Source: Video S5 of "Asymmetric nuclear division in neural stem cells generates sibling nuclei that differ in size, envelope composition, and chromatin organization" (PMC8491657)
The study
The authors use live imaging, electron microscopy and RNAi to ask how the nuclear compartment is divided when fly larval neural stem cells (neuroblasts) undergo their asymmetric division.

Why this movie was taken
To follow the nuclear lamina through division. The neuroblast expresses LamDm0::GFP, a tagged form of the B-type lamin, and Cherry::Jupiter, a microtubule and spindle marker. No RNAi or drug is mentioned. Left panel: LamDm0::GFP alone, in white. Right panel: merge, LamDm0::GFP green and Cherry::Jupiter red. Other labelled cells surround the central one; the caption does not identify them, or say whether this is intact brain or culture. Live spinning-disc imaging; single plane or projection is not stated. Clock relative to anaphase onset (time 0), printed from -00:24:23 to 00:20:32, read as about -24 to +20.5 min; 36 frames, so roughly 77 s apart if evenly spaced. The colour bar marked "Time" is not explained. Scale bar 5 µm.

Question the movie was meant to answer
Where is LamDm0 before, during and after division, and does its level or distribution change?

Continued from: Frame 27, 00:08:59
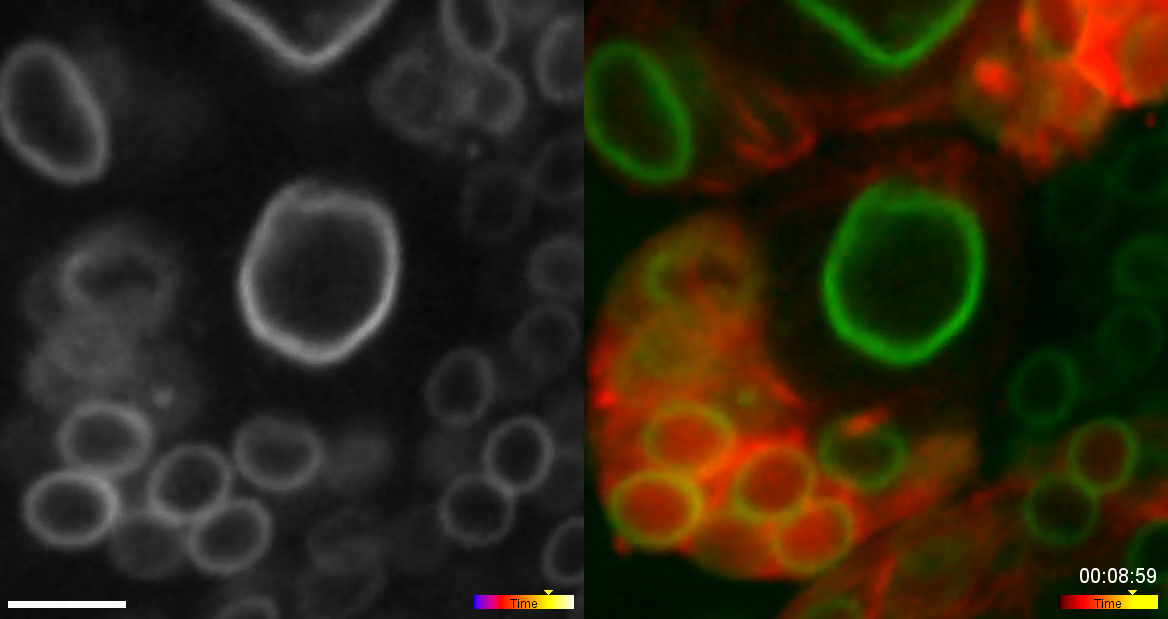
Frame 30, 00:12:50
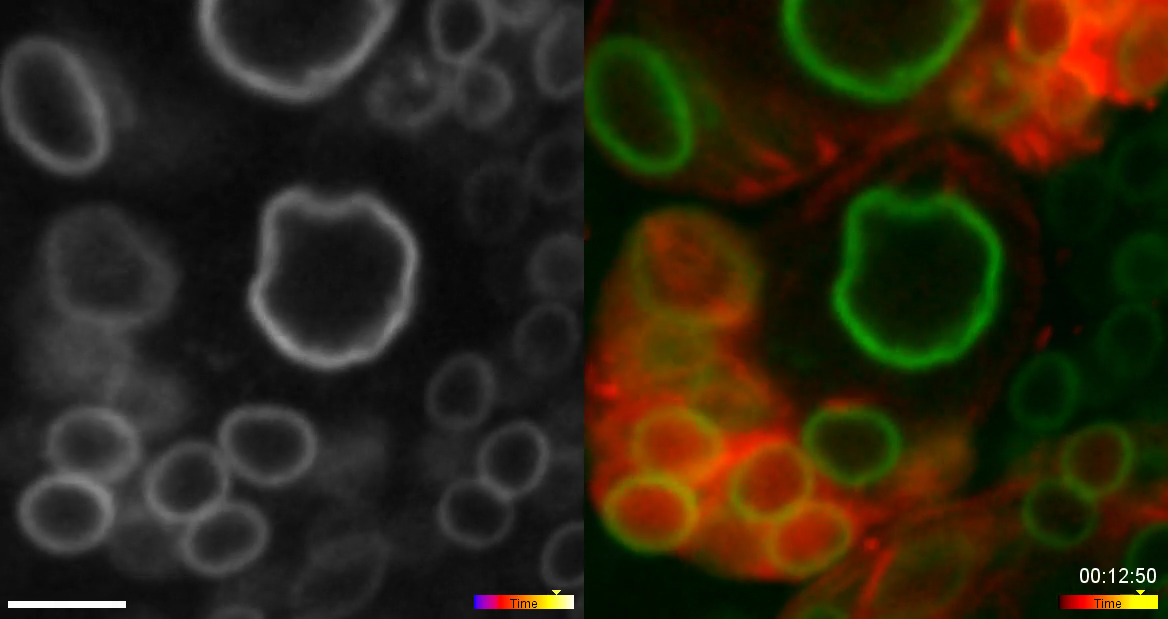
The neuroblast is probably settling into early G1: its nucleus now grows slowly, but its lamina becomes pliable and folded again. The nucleus widens only slightly, from about 6.8 to 7.1 µm, with its length near 8 µm, still short of the 9–10 µm seen before mitosis. The small fold at the pole opposite the daughter broadens into a concavity, and shallow dents appear along the sides. LamDm0 stays continuous without clear dimming, so this is deformation rather than breakdown. Envelope and lamin may be added faster than volume, leaving slack; sparse Jupiter fibres near the polar dent could press on it, but no aster is resolved.

The ganglion mother cell nucleus grows to about 4 by 3.6 µm. Its dent persists while the Jupiter bar lies beside it, then rounds out as the bar nearly disappears by 12:50, supporting a midbody pressing there; abscission remains unproven.

A small Jupiter-rich neighbour, probably an older ganglion mother cell, enters mitosis. From 10:16 a Jupiter bar lies across its nucleus between darker, probably chromatin-filled areas, and by 12:50 Jupiter foci mark two opposite ends. A dim LamDm0 rim about 5 µm across still encloses them, so this cell, too, seems to build its spindle inside a surviving lamina.

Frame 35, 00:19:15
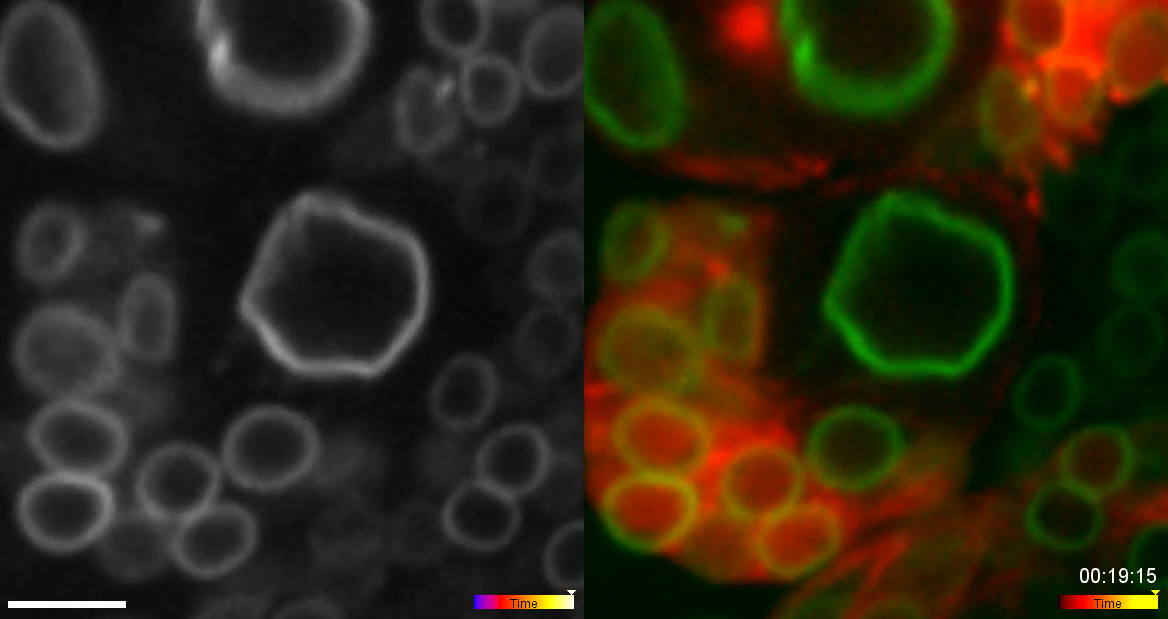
The neuroblast in early G1 resumes slow nuclear growth while its soft lamina folds and releases again. The dent at the pole opposite the daughter sharpens from 14:07, is deepest around 16:41, then opens by 19:15, leaving an angular nucleus about 8 µm in both directions. LamDm0 stays a continuous rim but fades slightly as the perimeter grows, as expected if lamin already assembled spreads over more surface. Jupiter fibres lie near the fold, but no aster is resolved. The daughter's nucleus stays near 4 µm, so the size difference is widening.

The dividing Jupiter-rich neighbour passes through anaphase and telophase inside a lamin-lined shell. At 14:07 its dim but still outlined LamDm0 profile is stretched to about 9 by 4 µm, and at 15:24 to about 10 µm, with thin Jupiter fibres running along it. By 16:41 the middle has lost its lamin and two rings about 3 µm wide flank a thick central spindle, which narrows to a focus by 19:15. A persistent, thinned lamina is therefore not special to the neuroblast; this cell simply divides it nearly equally. The large neighbour, by 19:15, has a bright Jupiter focus beside a dented lamina, perhaps a centrosome at prophase.

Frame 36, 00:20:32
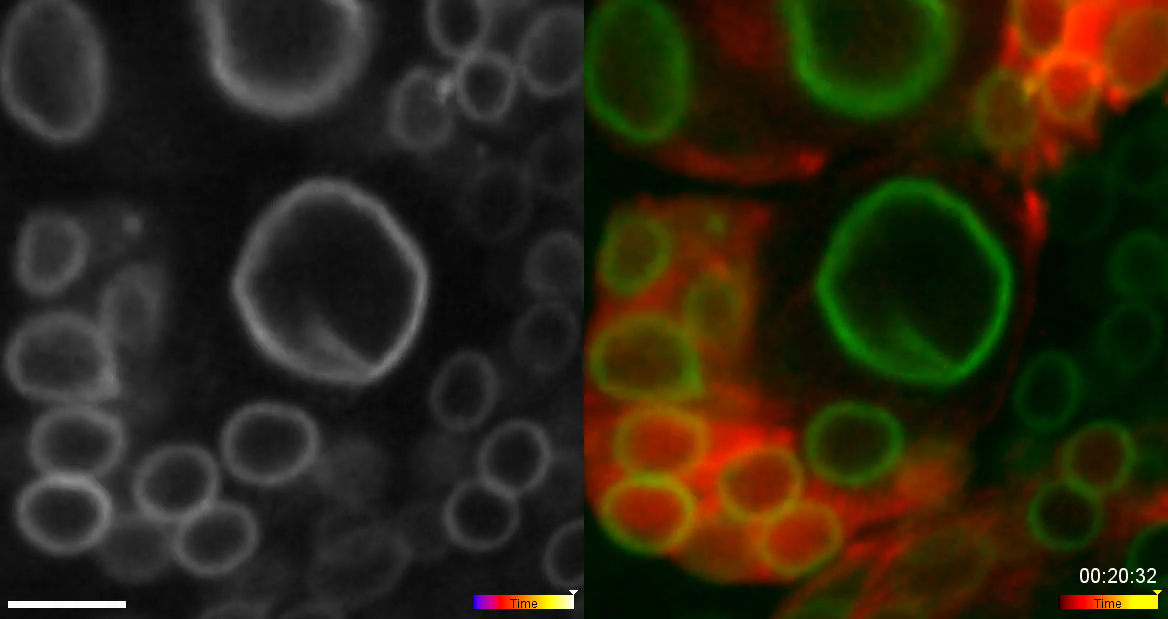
The neuroblast, now in early G1, continues to swell and smooth its nucleus, which grows from about 8 to roughly 8.3 by 8.7 µm, still short of its premitotic 9-10 µm. The angular corners and remaining dent opposite the daughter round out, but a wedge of LamDm0 appears inside the daughter-facing side, probably a new fold seen obliquely. The slack has therefore not gone. No Jupiter aster marks this fold, so its cause is open. The rim stays closed, showing that the lamina is fully re-formed; the daughter's nucleus remains near 4 µm.

Between the two new nuclei of the divided neighbour, the Jupiter focus fades, consistent with a dispersing midbody. A larger nucleus beside them gains a sharper rim and a pointed corner, from deformation or refocusing. The large neighbour's Jupiter focus is lost and its dent smooths, so my prophase reading is now weaker, although the centrosome may have left focus.

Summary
The neuroblast keeps its LamDm0 lamina as a flexible shell, thins it without fully dismantling it, and rebuilds it around two unequal nuclei. From about -24 to -9 min the closed lamina repeatedly folds and relaxes, then rounds with the cell by -7:42. By -6:25 Jupiter gathers on opposite sides, and by -3:51 both sites are deeply folded, probably at the centrosomes. Jupiter rises inside the nucleus by -5:08, before lamin falls, so the barrier probably leaks first. Spindle fibres cross the nucleus by -2:34 while the rim is still bright. LamDm0 drops sharply from -1:17 as cytoplasmic haze rises, consistent with release, probably by mitotic kinases. The remaining shell surrounds the spindle in early anaphase (1:17), then becomes a bulb and neck (2:34). The neck's lamina is lost by 3:51. The neuroblast nucleus has a bright closed rim by 5:08, when its daughter, probably a ganglion mother cell, has a dimmer, hazier ring. By 20:32 the nuclei measure about 8.5 and 4 µm, probably enlarged by import and membrane addition.

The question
The movie answers this clearly for distribution and partly for level. Before division, LamDm0 is a continuous nuclear rim (-24:23, -7:42). Relative to late prophase, the rim falls to about half at -1:17, a third at anaphase onset and a quarter at 1:17, partly entering the cytoplasm, yet still encloses the spindle and persists unevenly at 2:34. Most of the loss precedes shell stretching, which can explain the later dimming. The neuroblast rim regains its earlier brightness by 6:25, then fades by about a fifth by 20:32 as the nucleus grows, to near its level at the start. The daughter's ring stays dimmer. Steady distant neighbours argue against bleaching. Focus and an unstated imaging depth prevent measurement of total lamin, and whether old shell is reused remains unresolved.

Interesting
1. The neuroblast's lamina folds and releases within minutes before mitosis, and folds again by 12:50 as its nucleus regrows. Excess envelope or cytoskeletal forces could cause this. Folding is clear, its cause is not; volumetric imaging with microtubule depolymerisation or dynein inhibition could test it.

2. The shell narrows into an off-centre neck around bundled microtubules at 2:34, before a furrow is resolved. The central spindle may help shape the envelope and partition its material unequally. I am moderately confident of the shape, less of the cause. Membrane and chromatin markers, with laser cutting of the central spindle, could test it.

3. A smaller, Jupiter-rich neighbour, probably an older ganglion mother cell, also divides with its lamin shell in place: a dim rim encloses its spindle at 12:50, stretches to 9-10 µm at 14:07 to 15:24, and gives two similar nuclei by 16:41. Semi-closed division may thus be shared by progeny, with only its asymmetry special to the neuroblast. One cell, partly hazy, shows this; membrane and nuclear-import reporters in identified ganglion mother cells could test it.

